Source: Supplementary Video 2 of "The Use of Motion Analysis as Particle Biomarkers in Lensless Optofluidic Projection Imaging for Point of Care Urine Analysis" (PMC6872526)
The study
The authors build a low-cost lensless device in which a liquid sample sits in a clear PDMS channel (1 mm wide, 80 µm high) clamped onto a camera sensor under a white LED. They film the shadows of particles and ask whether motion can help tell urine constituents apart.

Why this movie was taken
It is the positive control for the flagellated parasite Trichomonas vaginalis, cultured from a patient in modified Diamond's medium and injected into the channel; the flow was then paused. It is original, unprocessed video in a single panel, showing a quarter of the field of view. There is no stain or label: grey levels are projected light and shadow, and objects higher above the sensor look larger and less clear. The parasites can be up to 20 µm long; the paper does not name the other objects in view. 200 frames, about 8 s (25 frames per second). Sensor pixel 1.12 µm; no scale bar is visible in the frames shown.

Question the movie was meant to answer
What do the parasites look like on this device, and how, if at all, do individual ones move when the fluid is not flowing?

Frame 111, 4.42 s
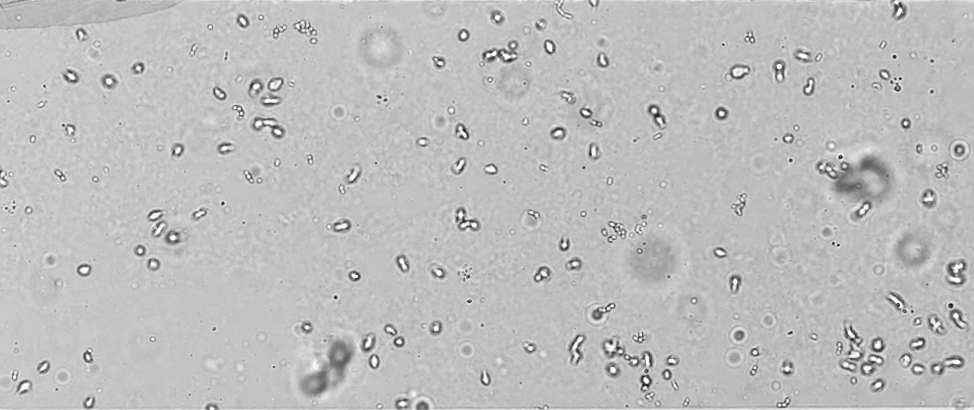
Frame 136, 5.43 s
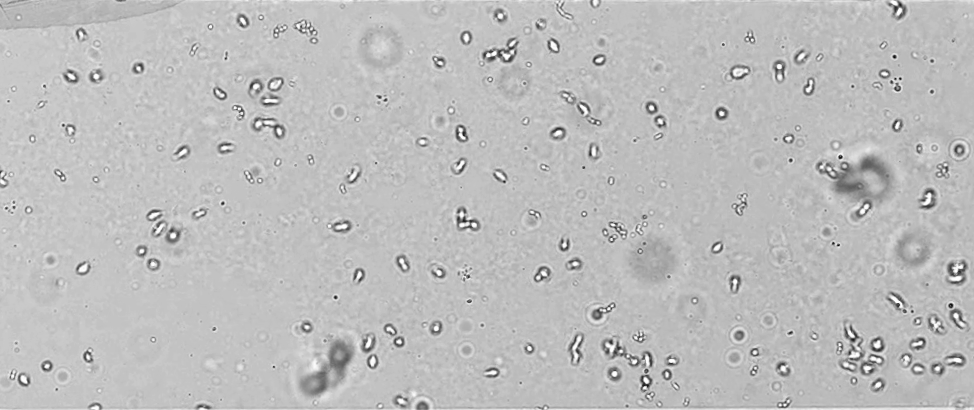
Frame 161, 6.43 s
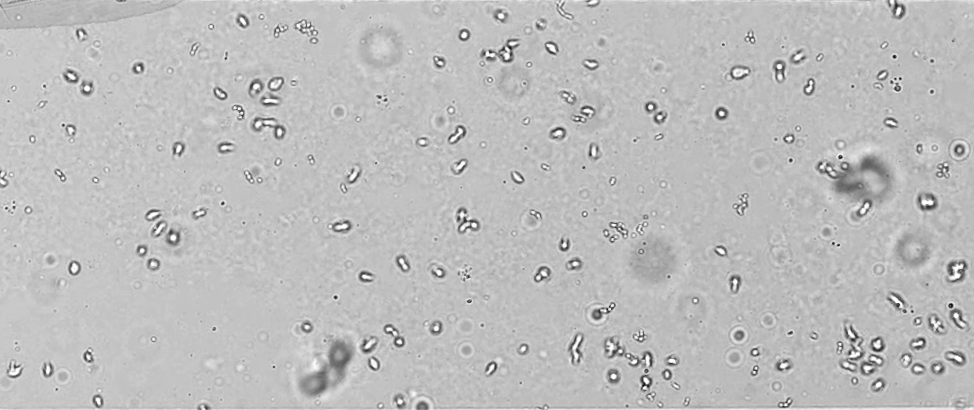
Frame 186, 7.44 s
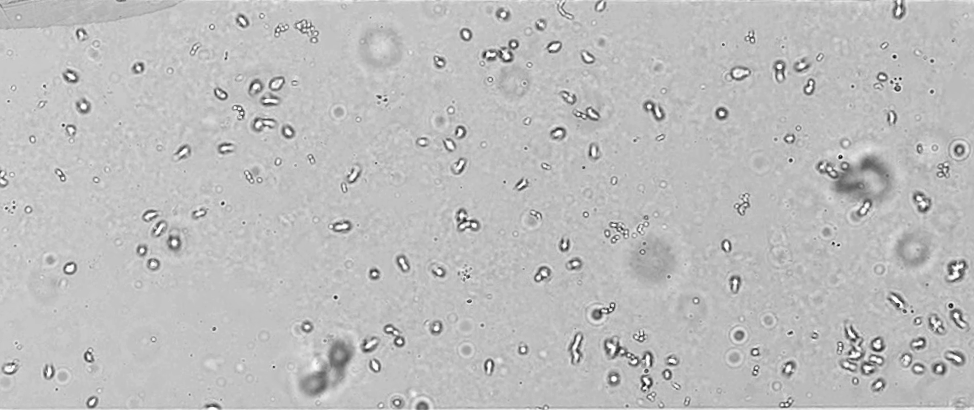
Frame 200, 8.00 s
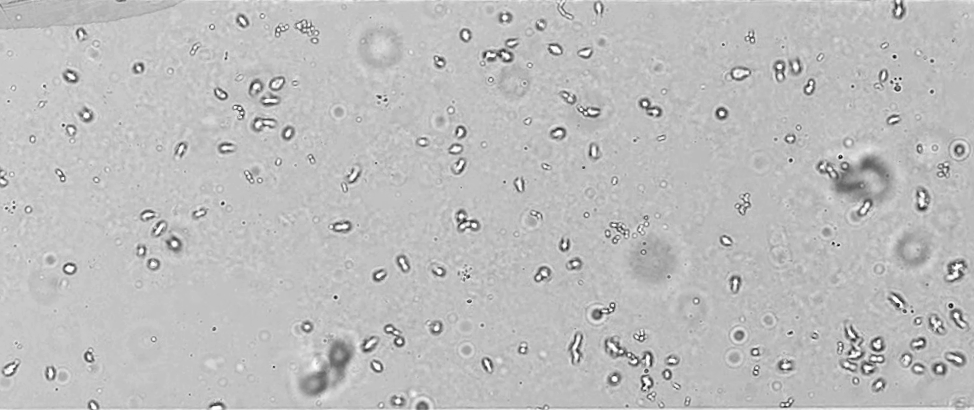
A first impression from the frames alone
A nearly still cell switches on and repeats the same tipping cycle about every 2 s. Seen: for nearly 4 s this cell stays close to upright with only slight sway. It then becomes compact (about 4.34–4.54 s), diagonal to low-angle (4.78–5.03 s), steeper (5.47–5.91 s) and upright (about 6.15 s). It repeats that order: compact (6.59 s), low-angle (7.08 s), steep (7.76 s), upright (8.00 s). Net displacement is only a few micrometres. Inference: flagellar torque began or became effective part-way through the film and sweeps the tilted cell round a cone, perhaps about a held end. Such a late start means that a still cell in a short clip need not be dead or a different cell type.

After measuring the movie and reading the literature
Slowly creeping parasite abruptly starts two-second cone-like sweeps
One parasite of 69 tracked objects crept very slowly for four seconds, then within about a quarter of a second began sweeping around its roughly fixed tail end about once every two seconds, and two others in the same film paused and restarted turning at another time.

One parasite near the left of the field, of 69 tracked objects, does what the first reader described, with two corrections. The cause cannot be tested in this film: flagella are not resolved and nothing shows what holds the cell.

Seen: for four seconds the cell stands roughly upright, creeping at about 1 px/s. Between frames 102 and 108 (about 4.1-4.3 s) its speed rises to 5 px/s and then about 8 px/s. It foreshortens, falls to a low angle, steepens, comes upright, and does it again. Matched images from the two passes correlate at 0.95-0.99, always 48-52 frames apart, a period of 2 s. The broad end sweeps a loop while the narrow end stays near one place; the fitted pivot misses the visible tail ring by about 3 px, so it is approximate. A tilted cell precessing about its tail would project this way, but depth is inferred.

First correction: the quiet phase is not stillness. The cell drifts a few pixels and its elongation slowly rises and falls. This is an abrupt five- to six-fold acceleration, and my strict quiet-to-active rule did not select it or any other object. Second: fewer than two cycles were filmed, so regularity beyond that is unknown.

A shared disturbance is unlikely. The nearest neighbour made only a small step at another time, and two other cells, of five others viewed closely, paused at about frames 25-73 and resumed turning at about frame 75. Flow itself is only weakly tested: fixed dots may be stuck, and a small ring beside the cell shifted by 0.4 px. So three cells pass from quiet to active within seconds, which supports the caution that a quiet cell in a brief clip need not be dead. It says nothing about the 36 objects quiet in both halves.

The drive may have started, or the flagella may have beaten all along until a second contact let go. Tethered mouse sperm spin and change behaviour abruptly without a change in beat, so a change of attachment is a serious alternative. Continuous slow rotation is less likely, because the second cycle passes the same pose without a pause.

The source paper reports slow spinning and corkscrew motion and shows this cell as a blob in an eight-second sum; the timing is absent there. Run-and-tumble-like changes are cited for trichomonads. I judge this a real, modest new instance of known intermittent flagellate motion. A longer film resolving flagella, ending with a viability dye, would decide between restart and release.

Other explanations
(1) Mechanical release: flagella beat throughout and a second contact let go at about 4.2 s, leaving one tail tether. About 35 of the 75 points above, not separable here. For: slow creep before onset, tail ring visible from about frame 71, loop centre displaced from the quiet position. Against: no bond is seen to break. (2) One continuous motion with a slow quarter, about 12%. For: quiet frames resemble frames 149-157 at NCC 0.92-0.97, and the aspect ratio makes one slow hump. Against: cycle 2 passes the same pose without a dwell, and the quiet centroid moves right and up, not along the later counter-clockwise loop. (3) Residual flow tumbling a passive cell, about 5%. For: weak flow test, and the 0.4 px shift of the adjacent ring. Against: the cell returns each cycle, the neighbour does not share it, others start at another time. (4) Bump by another swimmer or bacterium, about 7%. No body is seen touching it around frames 95-110; unresolved bacteria are not excluded. (5) Compression or tracking artefact, about 1%: segmentation-free measures agree.

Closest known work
Nearest: PMC6872526 (source; passages and figures read): same cell in the overlay and generic slow spinning. What is left as new is only the timing: a sharp onset, about 2 s cycle and pauses. PMC4354980 (passages read): mouse sperm tethered to the chamber surface spin, and attached cells change orientation or detach spontaneously with little change of beat. Same: tethered spinning and abrupt unprompted change at constant beat. Differs: sperm, flagella resolved. PMC8630684 (passages read): trichomonad flagella show multiple beat motions like run-and-tumble, citing Lenaghan 2014, which I could not find in the open set, so prior description there is not excluded. PMC10434240 (passages read): T. vaginalis switches between flagellate swimming and surface-attached amoeboid form; differs: shape change, over minutes. PMC6290798 (passages read): holographic motility detection including T. vaginalis; no individual bout in the passages. PMC13750659 (passages read): non-motile pseudocyst is viable. Same: still does not mean dead; differs: a long-lasting stage.

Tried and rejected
First segmentation script returned nothing and was replaced. Ellipse and bright-core angles are noisy in compact, nearly round frames, so timing rests on image change, centroid and template matching. One script stopped with an error after the matching step; its remainder was rerun. Of five other objects viewed in montage, two pause and restart; y 246, x 720 slows and turns throughout; y 132, x 558 becomes quieter instead (active to quiet, 1 of 69); y 324, x 931 was segmentation jumping in a cluster. Motion energies for cells near y 184, x 495 and y 275, x 349 probably reflect cells swimming through a fixed window and were not counted. The automatic rule returned 0 of 69 quiet-to-active cells: the target's early energy was above my cut-off and the other two were active in the first second. A population bout fraction is therefore not claimed.

